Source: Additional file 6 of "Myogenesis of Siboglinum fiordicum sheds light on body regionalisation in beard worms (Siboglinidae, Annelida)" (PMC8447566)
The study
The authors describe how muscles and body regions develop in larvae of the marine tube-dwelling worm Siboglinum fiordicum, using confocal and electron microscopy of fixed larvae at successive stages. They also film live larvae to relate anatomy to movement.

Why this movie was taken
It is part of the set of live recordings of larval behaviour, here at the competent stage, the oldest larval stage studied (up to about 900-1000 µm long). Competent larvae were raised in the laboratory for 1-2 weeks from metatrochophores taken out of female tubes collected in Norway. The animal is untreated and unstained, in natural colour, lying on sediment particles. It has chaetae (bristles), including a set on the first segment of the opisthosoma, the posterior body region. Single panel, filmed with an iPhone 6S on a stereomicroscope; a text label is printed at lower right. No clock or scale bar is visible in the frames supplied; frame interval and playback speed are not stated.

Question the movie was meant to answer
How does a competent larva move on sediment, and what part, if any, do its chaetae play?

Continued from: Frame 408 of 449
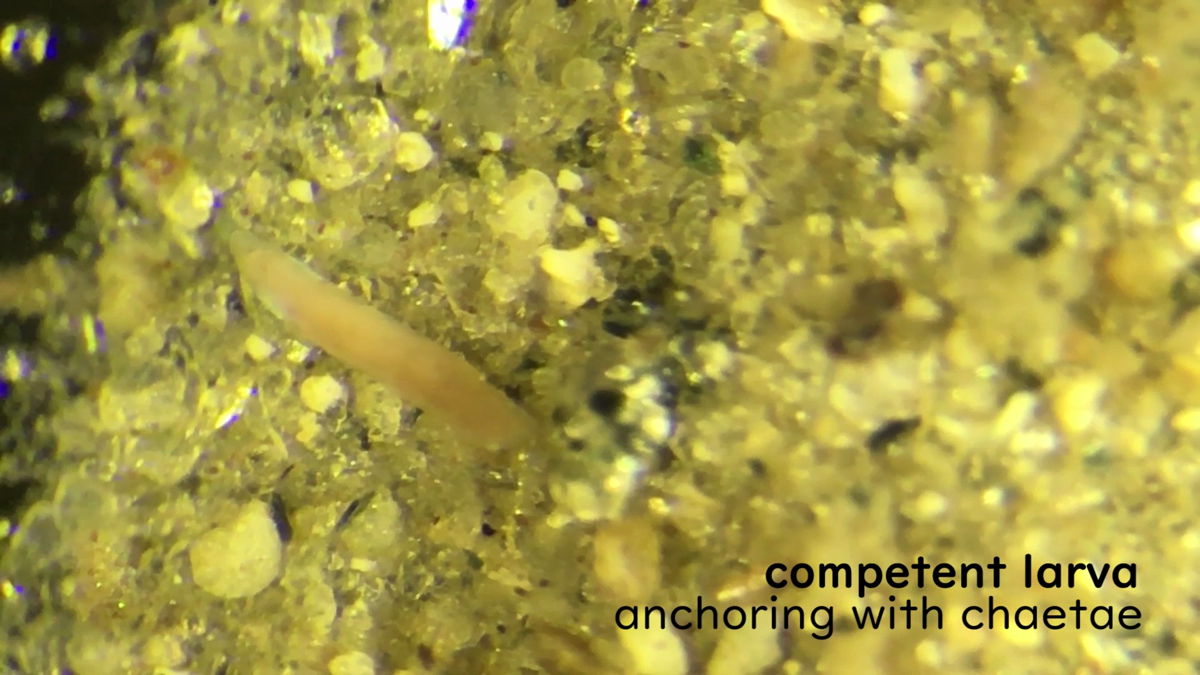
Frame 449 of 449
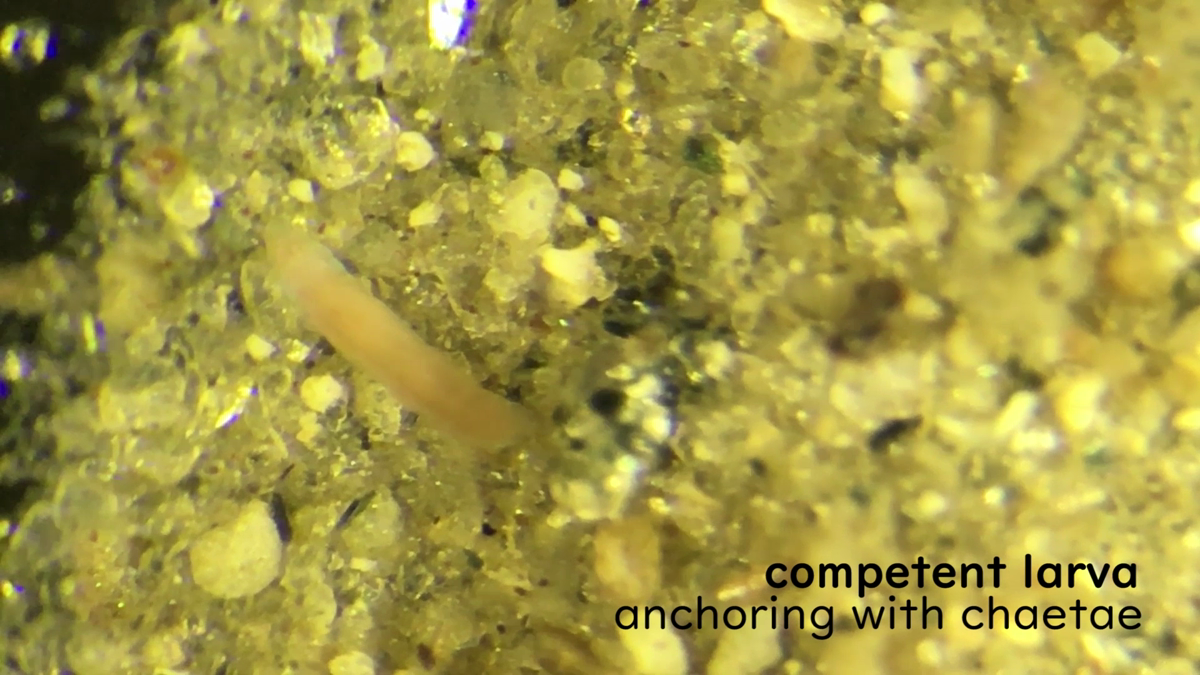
The larva ends the movie by bending away from the rounded pale grain and drawing its free end back toward its hold, reversing the preceding swing. Longitudinal muscle along the flank facing away from that grain is probably shortening more than its partner: the trunk pivots, curves near the held end and loses somewhat under a tenth of its visible length, nearly all of it at the translucent tip, while the opaque body hardly shortens. The movement is slow and steady after a brief lag, without the abrupt change expected from a twitch. Thickening is slight and the tip grows indistinct, so lifting of the tip could account for much of the apparent shortening. The tip's translucent margin fades with that blur, leaving the outer-layer reading tentative.

The held end again stays beside the same dark grains. Across the movie it has withstood pulls, pushes and sweeps while the larva reached and retracted without crawling away. This supports anchoring with a flexible pivot; that chaetae provide it is plausible but not shown directly, since they were never resolved.

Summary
The larva behaves as a muscular, fluid- and tissue-filled cylinder working against one held end. Longitudinal muscles probably shorten and bend it, while circular muscles or elastic recoil restore its length. After a slight outward creep, it drew its free end back from about frame 121, losing about three tenths of its visible length by frame 150 and a third by 170, as the part nearest the free end thickened most. By frame 170 its curve had reversed, and by frame 190 it had re-extended by about a sixth, slimming mainly toward the free end. It then bent sharply near the held end (frame 217), with small notches along the concave flank. From there it extended slowly and almost continuously until about frame 345. The steps between 297 and 318, which look still one by one, belong to this creep and together carry the free end about a tenth of a body width outward. It stayed nearly still until about frame 387, swung toward the rounded pale grain by 408, then bent back by 449 with little shortening of the opaque body. Throughout, the held end stayed beside the same grains with only small changes in angle or position, and the larva made no net advance.

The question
The movie answers the question partly. It shows that the larva moves on sediment by muscular shortening, stretching and bending around a persistent hold at one end. The best evidence is the retraction at frames 121–150, the reversal and re-extension at 170–190, and the bend at 217, when that end kept its place as the body moved. The slow creep at 297–318 adds little because it barely loads the grip. Chaetal anchoring is plausible and is the authors' printed interpretation, but the bristles are never resolved and the held end is not independently identified as the opisthosoma. Other work also places chaetae in rows on the trunk of these larvae (PMC9613708), so a chaetal hold need not be opisthosomal alone. Adhesion or wedging remains possible: in the study's companion recording of a larva burrowing head down, the body shortens and re-extends about its buried front end, so an end can be held without the rear chaetae. Forward crawling, and how anchoring might aid it, are not shown.

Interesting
First, the hold acts as a flexible pivot through retraction, extension and bends to both sides (frames 121–217, 387–449). It might let a settling larva probe without losing its place. I am fairly confident of the pivot, but not of its mechanism. High-magnification side views, with chaetae trimmed or the larva placed on smooth agar, would test this.

Second, thickening and slimming are strongest toward the free end (136–190, 252–345), while the rear of the trunk keeps its width more nearly. If that end is the front, this fits the circular muscle that the study's companion recordings place in the forepart. Confidence is moderate for the uneven width change and lower for its cause, because focus and tilt also change and a translucent tip does not by itself identify the head. Tracking surface marks in two views, then staining muscle in the same larva, would help.

Third, bending concentrates near the held end, with notches on the concave flank at 217. This may mark a more compliant zone or a boundary between body regions, or may simply be buckling beside a fixed end. Confidence is low. Checking whether the notches recur at the same site, and matching them to muscle and segment anatomy, would discriminate.

